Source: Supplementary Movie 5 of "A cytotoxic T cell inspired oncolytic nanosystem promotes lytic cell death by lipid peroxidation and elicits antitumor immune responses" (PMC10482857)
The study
The authors build "TIOs", particles about 10 µm across made from macrophages that have taken up light-converting nanoparticles and were then frozen in liquid nitrogen, so they are no longer metabolically active. TIOs are meant to attach to tumour cells through surface proteins and, under 980 nm near-infrared (NIR) light, to produce reactive oxygen species and release RSL3, an inhibitor of the enzyme GPX4. The study tests how tumour cells respond.

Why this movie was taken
It is one of six time-lapse movies covering three mouse tumour cell lines (4T1, CT26, EMT6), each with bound TIOs, with or without NIR. This one is EMT6 with NIR; its partner without light is Movie 6. Single greyscale panel that looks like transmitted light, with no fluorescent marker. No label distinguishes TIOs from cells. No clock is printed, and the frame interval and light dose for the movie are not stated. A scale bar is at lower right; its length is not legible here.

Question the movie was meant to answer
Does the appearance of EMT6 cells with bound TIOs change during NIR irradiation, and if so how, when and in which cells?

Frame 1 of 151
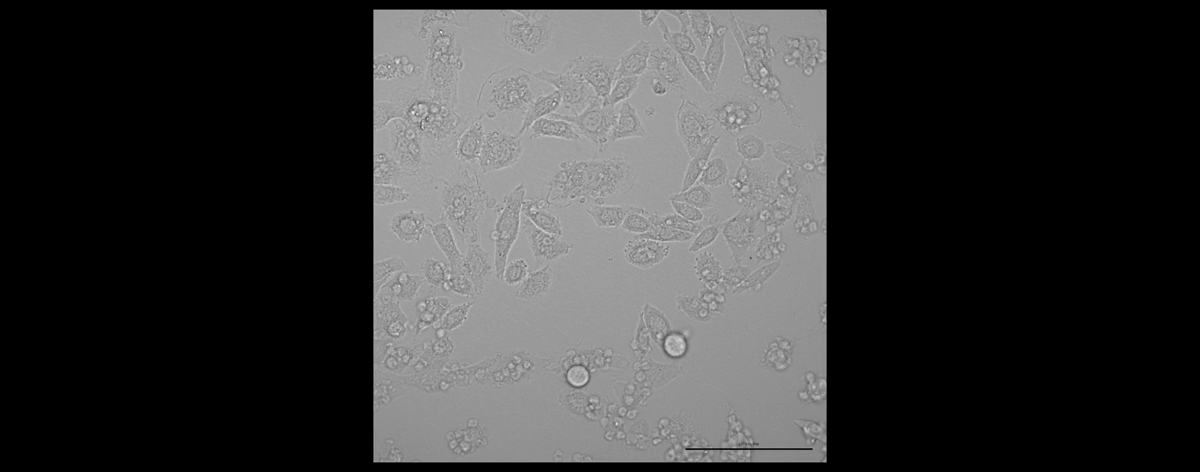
EMT6 cells, a mouse mammary carcinoma line, grow attached to the dish here, and their survival depends on keeping the plasma membrane sealed. In mammalian cells generally, GPX4 uses glutathione to reduce lipid peroxides in membranes. RSL3 blocks that repair while reactive oxygen species start new peroxidation, so NIR-activated TIOs should attack the membrane from both sides. If the lipids fail, ions and water would be expected to enter and the cells to swell, the course typical of ferroptosis, though shape alone cannot identify that pathway.

At this point most cells still hold their adhesions and shape: many are spindle-shaped or polygonal, with tapered ends, sharp edges and in some a visible oval nucleus. Small round bodies cluster over many cells, sometimes a dozen or more on one; these are probably TIOs, although vesicles or blebs could look similar without a label. Other cells carry few or none, giving a useful comparison within the field. The two large, bright spheres are probably rounded cells, either in mitosis or loosely attached. Several cells are already granular with ragged, beaded margins, so some stress or retraction may predate any effect of light. Clear swelling or ballooning is not yet evident, making this the baseline.

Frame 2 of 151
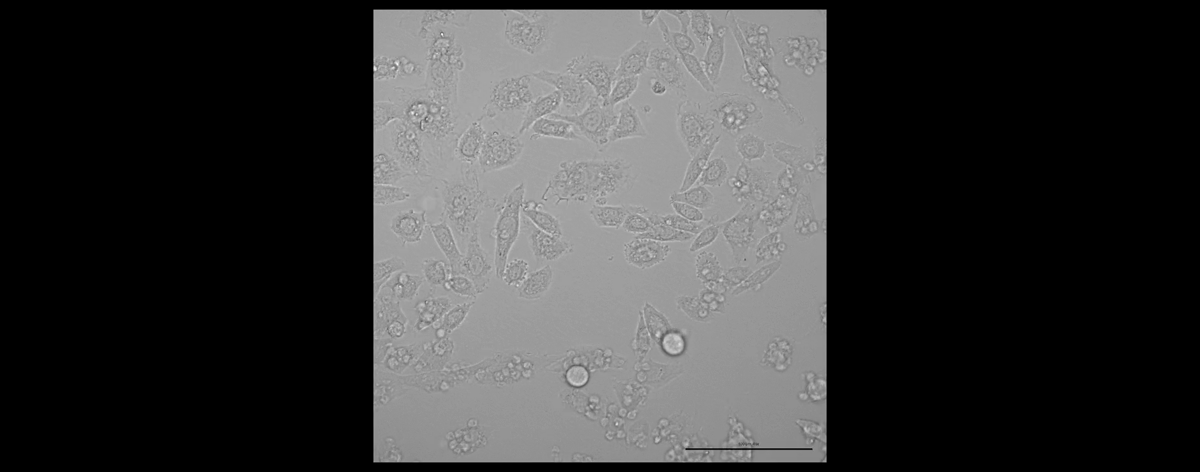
A few EMT6 cells pull in their thin margins over this interval, while most keep their adhesions and outline. The granular cell left of the upper cluster loses the broad, smooth-edged sheet that surrounded its body. The large cell in the middle of the field replaces a smooth curved edge with a ragged one trailing short threads, which look like retraction fibres left at sites still stuck to the dish. A small round cell beside the long spindle also becomes more beaded at its rim.

The likely process is loss of actin-driven protrusion, with the contractile cortex drawing the edge inward; a collapsed fluid-filled bleb is another possibility for the first cell. Migrating cells also retract, so early oxidative stress is only a guess. These changes are not concentrated in the cells carrying the most probable TIOs, many of which look almost the same, and no cell clearly swells or balloons.

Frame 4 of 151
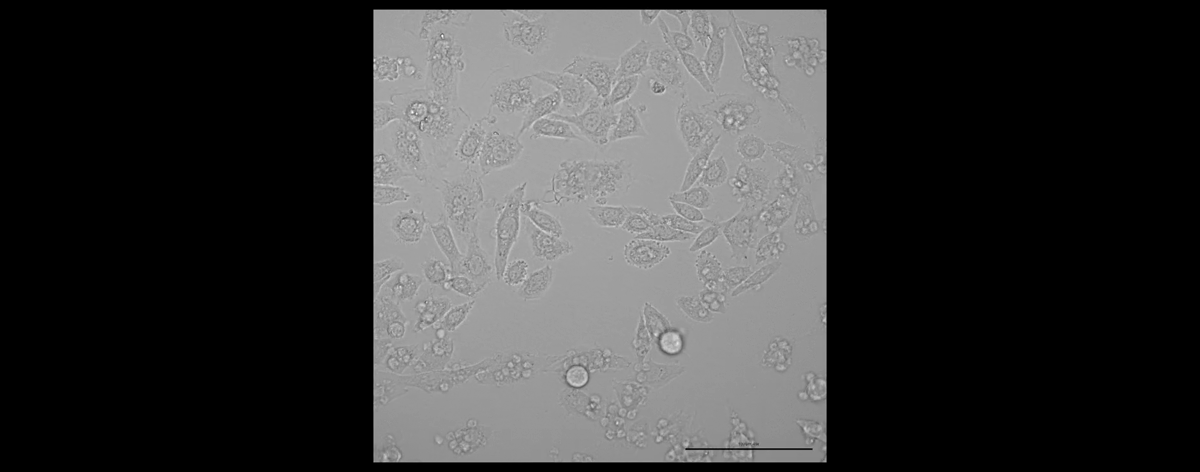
The EMT6 cells are still remodelling their edges, and the response goes both ways: some margins withdraw while others spread. The large granular cell in the middle of the field draws its ragged side further in, leaving the branched threads outside its new border. This supports the earlier reading of retraction fibres, membrane tethers held by adhesions that have not yet let go. In the upper cluster, by contrast, a cell with a beaded border regains a smoother, straighter edge, probably through renewed actin-driven spreading.

Faint curved outlines now lie beyond the granular bodies left of that cluster. These could be thin lamellae or very thin-walled blebs, so the sheet loss noted earlier may be reversible. The oval cell below the central row keeps its beaded rim without enlarging. Cells carrying many probable TIOs hold their shape, and none balloons, so these frames do not show membrane failure or a TIO-linked response.

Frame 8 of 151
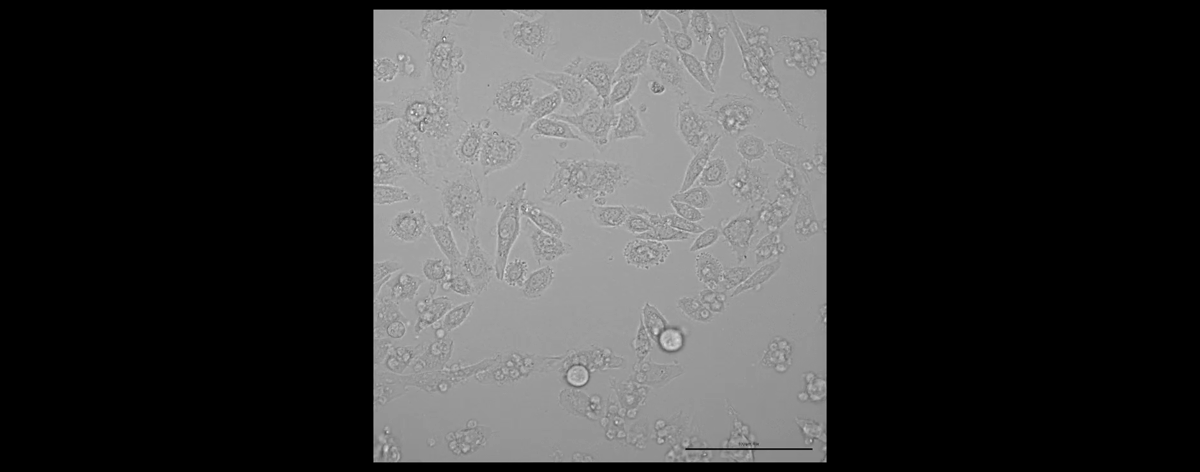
The EMT6 cells are still cycling their edges rather than losing their membranes. The large granular cell in the middle of the field advances again: its branched threads give way to a thin sheet with a spiky front. Those threads were therefore probably at least partly folds or ruffles of a mobile margin, not simply the retraction fibres I proposed earlier. Renewed actin assembly would explain the spreading, and would require cell energy and working adhesions.

Elsewhere tension seems to win. The faint curved outlines left of the upper cluster disappear, showing that those thin lamellae or blebs were short-lived. A spindle cell right of the central row shortens and draws its tip back from its neighbour, whose border sharpens as it pulls inward. The small cell beside the long spindle keeps a knobbly rim, perhaps from small cortical blebs.

Heavily loaded cells mostly hold their shape, and no cell balloons, so a TIO-dependent injury is still not apparent.

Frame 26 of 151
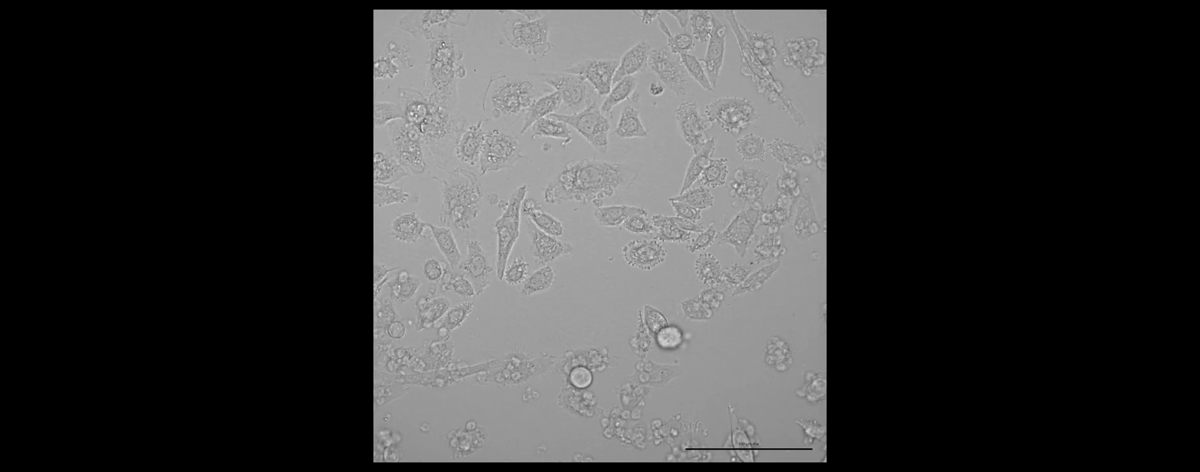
The EMT6 cells now shift from reversible edge cycling to a more sustained contraction that reaches a growing number of cells. The smooth spindle right of the central row shortens and becomes beaded from about frame 13, and stays so. The right half of that row follows by frames 20–26, as do several polygonal cells above it. The large granular cell further up loses its surrounding sheet and keeps a knobbly rim. In the upper cluster, one cell pulls free of its neighbours.

The beads are probably small cortical blebs or membrane folded as the edge withdraws, with actomyosin tension overcoming adhesion. Oxidative stress could cause this, but so could general light or culture stress, since some EMT6 cells also show beaded rims in the movie without NIR.

Several responders carry few obvious TIOs, so contact alone does not predict the change; diffusible oxidants or released RSL3 might reach them. The long left spindle stays smooth, and the large middle cell still has a thin sheet and a clearer nucleus. No cell balloons, so membrane failure is not evident.

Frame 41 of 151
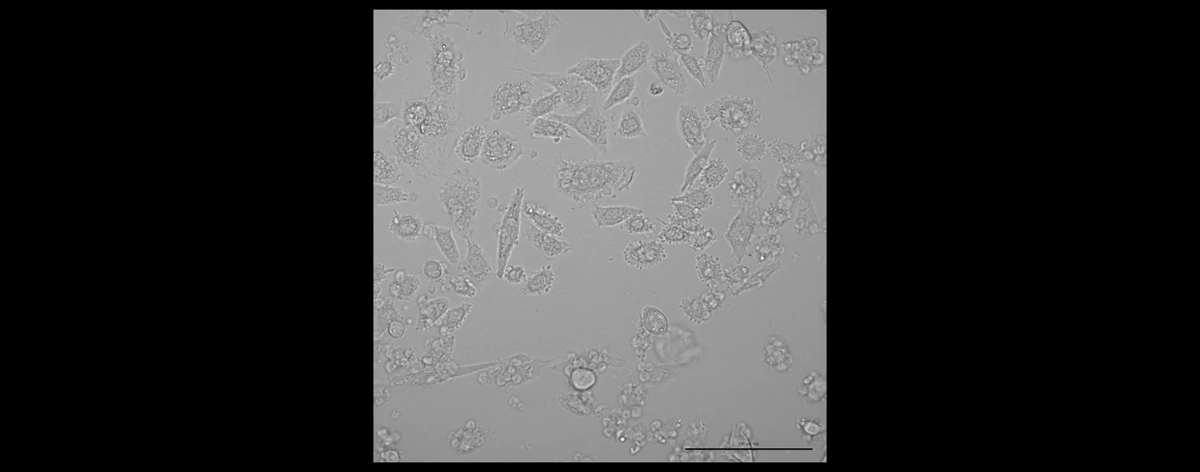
One EMT6 cell now loses its volume barrier, the first event here that looks like membrane failure. The bright sphere beside the oval cell, about 20 µm across if the scale bar is 100 µm, becomes lumpy by frame 30. Between frames 34 and 36 it abruptly becomes a pale balloon about 28 µm across, then widens to about 33 µm and fades through frame 41. Water entry through a leaking membrane, with dilution or loss of cytoplasm, would explain the drop in refractive contrast. That fits lipid peroxidation and ferroptosis, but other lytic deaths look alike. It carries few obvious TIOs, and its early rounding may mean it was already vulnerable.

Contraction also reaches more cells. The long spindle at the upper right collapses between frames 29 and 31, then rounds up, leaving a thin tether, probably as adhesions give way under actomyosin tension. The smooth oval cell below the left spindle beads only by frame 41. Yet its polygonal neighbour rounds and then re-spreads, so retraction is not always terminal. Most cells have not ballooned.

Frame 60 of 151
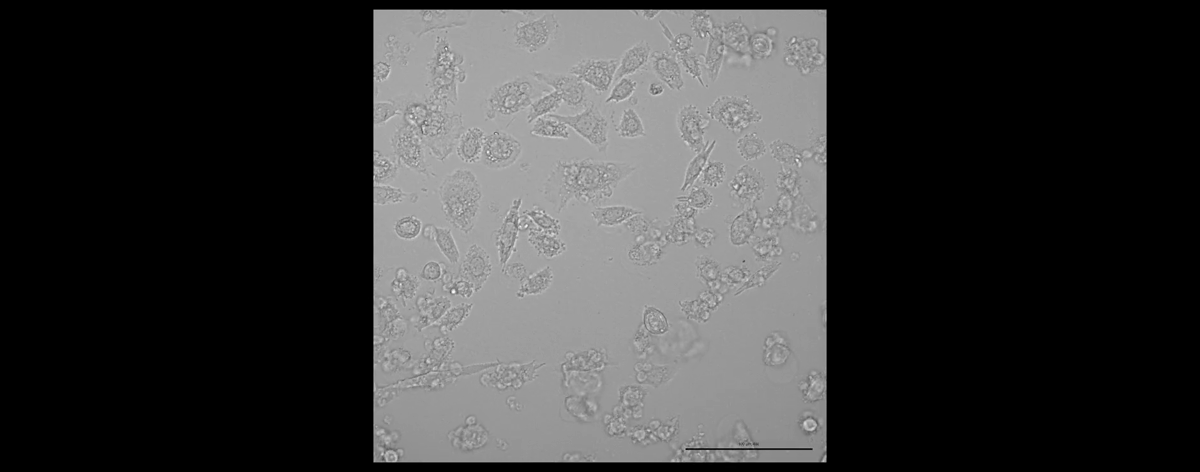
Membrane failure now reaches attached EMT6 cells as well as rounded ones, often after contraction. The upper-right spindle, already collapsed into a tense oval, becomes a wider, pale, granular body between frames 46 and 48. The isolated right-hand cell is swollen by frame 50 and carries a thin-walled balloon by 54. Both bear several probable TIOs, so a heavy load might hasten failure, although this is only a guess from two cells. The second bright sphere repeats the first one's course: it becomes lumpy by frames 45–47, then wider and pale by 54, as expected if water enters and cytoplasm is diluted or lost.

Cells with few obvious TIOs soon follow. The small round cell at the foot of the left spindle gains a clear rim and pales between frames 54 and 56. The oval beaded cell below the central row exchanges its beads for a smooth bulge by frame 55, and by 57 is a pale balloon, probably because influx stretches membrane off the cortex. Delayed ballooning fits ferroptosis but does not exclude other lytic death.

The long left spindle, smooth until recently, shortens and beads. Yet the large middle cell extends its thin sheet again, so some cells still control their actin and volume. Timing therefore differs between neighbours, perhaps with oxidant dose or antioxidant reserve.

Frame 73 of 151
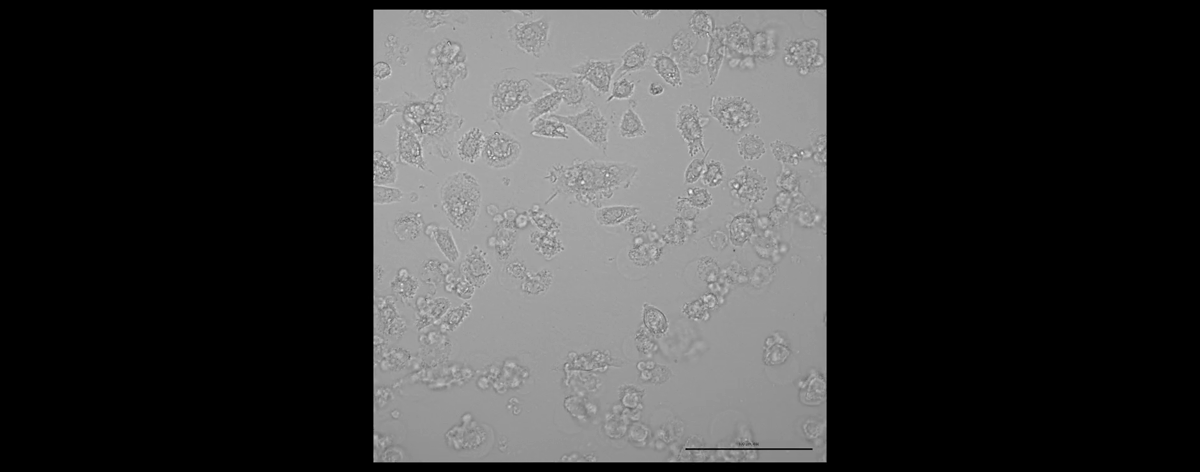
EMT6 cells now lose volume control in quick succession, and the delay between contraction and failure varies widely. At the right of the central row, the spindle that beaded near frame 13 is a pale ring by 62, and its neighbours in the row fade between frames 59 and 62, so that spindle stayed contracted for nearly 50 frames. The long left spindle, beaded only since about frame 57, carries large clear blebs by 67 and fades, a delay of about ten. The oval cell below it, beaded since frame 41, gains a thin-walled balloon only by frame 71. The very long thin cell near the bottom collapses along its length by frame 62, probably as its adhesions release under tension, and by frame 67 is a pale, bubbled remnant.

Large, clear blebs suggest membrane lifting off a weakened cortex as water enters, with fading contrast marking diluted or lost cytoplasm. Lipid peroxidation would explain this, but shape cannot establish ferroptosis. Two smooth round cells near the left edge also turn knobbly, then pale.

The large middle cell withdraws its sheet, leaving a straight thread, yet does not balloon. Several upper polygonal cells and a small smooth spindle with a round body at its tip hold their outlines, so sensitivity still differs between neighbours.

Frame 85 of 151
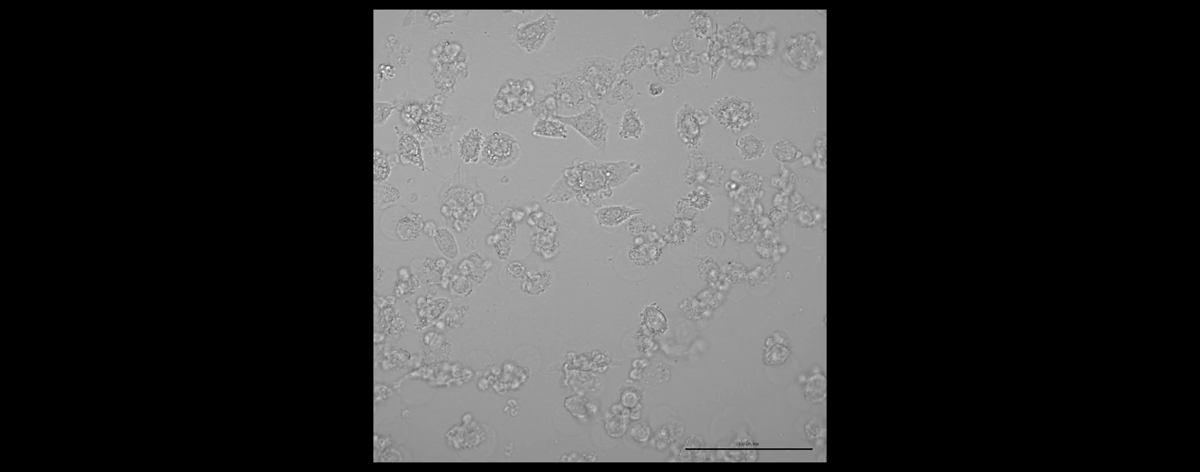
Membrane failure now runs through the upper cluster, broadly from right to left. The cell at its upper right pales at frames 75–76, and its neighbour further right balloons at 77–78. The small beaded cell to their left crumbles by 83. The polygonal cell, the rounded cell beside it and the short spindle at the cluster's left end are lost almost together by 84, the spindle after first rounding into a smooth oval. Ferroptosis can spread between touching neighbours in other cultures (PMC11947162), so this order may reflect transmitted lipid damage. The small reversal at the start and the near-simultaneous finish, however, would fit similar oxidant doses or chance equally well. Two touching cells just below keep their edges, so contact alone has not been enough.

The right-hand and small cells kept beaded rims for about ten frames or more before failing, whereas others here beaded little, so a long contracted phase is common but not obligatory. The large oval cell at left throws out big blebs by frame 85, and the small spindle with a round body at its tip swells and pales: its resistance was only delay. The large middle cell, carrying many probable TIOs, instead re-spreads at both ends, implying working actin and adhesions.

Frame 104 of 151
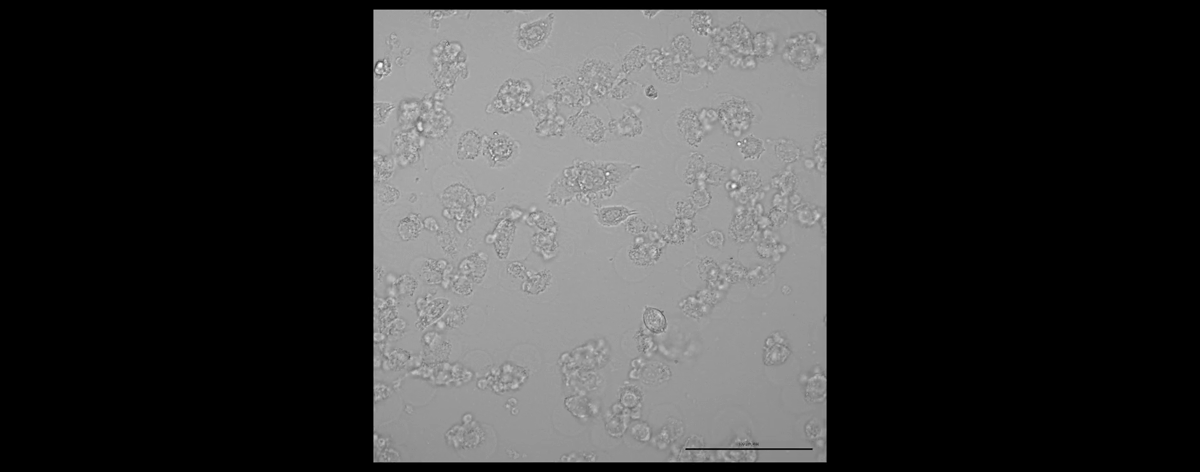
Membrane failure now reaches most of the remaining attached EMT6 cells, and the final step is quick. The small spindle with a round body at its tip goes from a sharp oval to a faint granular patch by frame 88, as expected if water entry and loss of cytoplasm follow rupture. The two touching cells below the upper cluster also fail, the polygonal one by about frame 88 and its partner by 98. I used their survival to argue against spread by contact, but it was only a delay.

In the touching pair to their left, one cell exchanges its beads for a thin, smooth bulge by frame 91, then pales, while its partner stays granular. At far left, a tailed cell contracts before failing, and its neighbour's sheet is lost by 101.

The large middle cell still withdraws and re-extends its left edge despite its many probable TIOs, and the spindle below it keeps its outline. Stronger antioxidant defence is one possible reason.

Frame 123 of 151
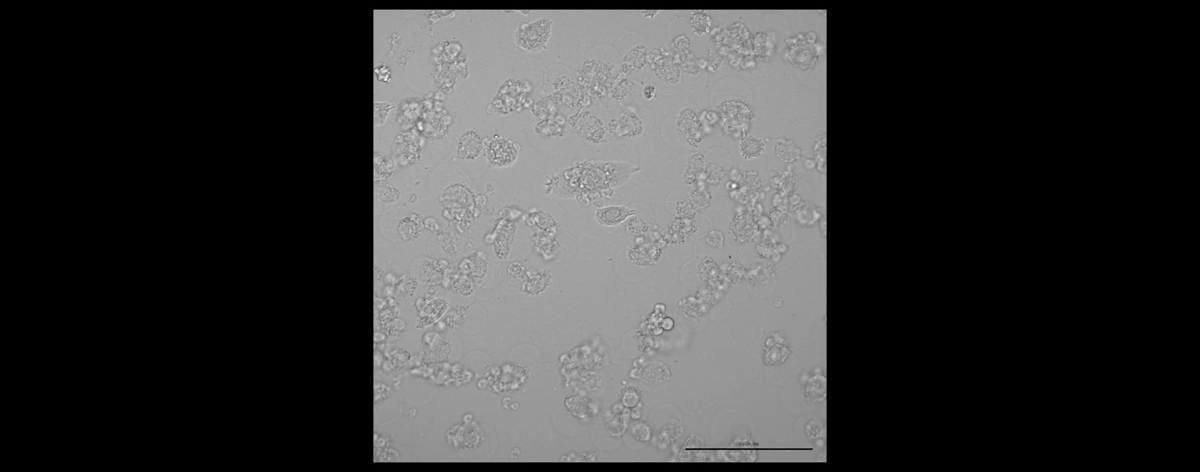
One of the last intact EMT6 cells now dies along a different-looking route from its neighbours. The sharp-edged oval cell in the lower middle of the field holds its shape through frame 110, then by 113 contracts into a compact, highly refractive body. By 117 it has broken into small lobes with a clear bubble above, and by 123 the lobes are fewer, rounder and larger. Strong cortical contraction, driving blebs through weak points in the cortex, would explain this. Its retained contrast suggests the contents are not yet diluted; apoptosis can look like this, but so can blebbing before lytic rupture.

The bright body at upper left blebs too, changing its lumps between almost every pair of frames while staying refractile, so it also still holds its contents. The tapered cell at the top withdraws its tip and becomes granular. The large middle cell pulls in its left sheet, leaving branched processes, yet it and the spindle below keep distinct nuclei and edges. Elsewhere, most failed cells are static, and thin circular outlines still surround many, probably lingering membrane balloons.

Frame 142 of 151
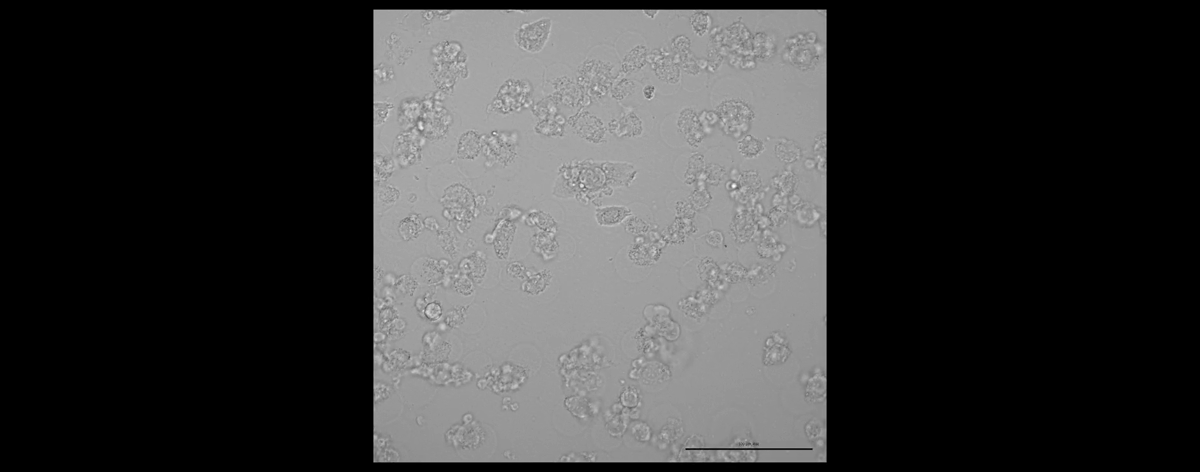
The lobed EMT6 cell in the lower middle now loses its volume barrier, so its different-looking route ends in lysis too. Its lobes enlarge slowly yet keep their contrast through frame 139, then by 142 are abruptly wider and pale. That favours blebbing before rupture, the alternative I raised last time, although lysis following apoptosis remains possible. Slow inflation then sudden fading suggests the membrane held most of the contents until it tore.

Other late cells also fail: the lumpy bright body at upper left pales by 133, and the round granular cell left of the large middle cell becomes a faint patch by 136. At lower left, a sharp oval cell rounds into a small, bright sphere.

The large middle cell instead turns its branched left processes into a broad sheet by 133, and the tapered top cell regains a smooth edge, so its withdrawal was reversible. Both probably retain working actin and ATP; the spindle below also stays sharp-edged.

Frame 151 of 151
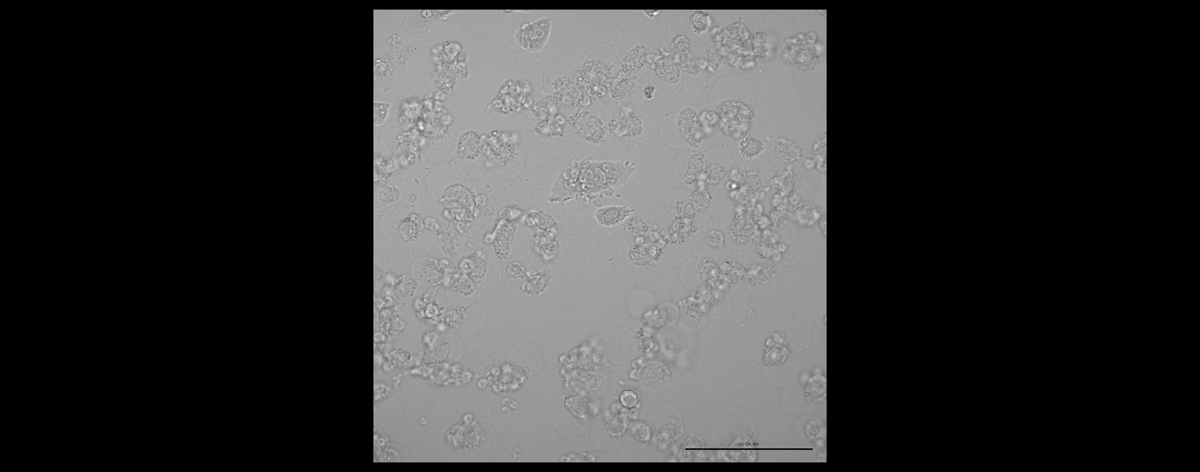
The lobed EMT6 cell in the lower middle finishes lysing: its separate lobes widen and pale by frame 145, one is a faint round balloon by 147, and by 151 only thin outlines remain. I wrote that the membrane tore, but these outlines keep expanding after contrast drops, so gradual leakage through nanometre pores, as described in other ferroptotic cells (PMC8167089), may fit better.

Two small round cells differ: the bright sphere at lower left turns lumpy, while one near the bottom becomes smooth and refractile, perhaps rounding before failure.

The large middle cell narrows its left sheet into a spiky point, still remodelling its edge; the spindle below and the tapered top cell keep sharp outlines. A round beaded cell at the right still moves its rim too, so beading can persist without failure.

Overall, most cells contracted or blebbed, then ballooned and faded at very different times, and a few persisted. Visible TIO load showed no clear relation to when a cell failed. In Movie 6, without NIR, cells keep moving and I see no thin-walled balloons, although one loose sphere fades. This supports light as the trigger; identifying the pathway requires lipid-peroxidation or inhibitor tests.

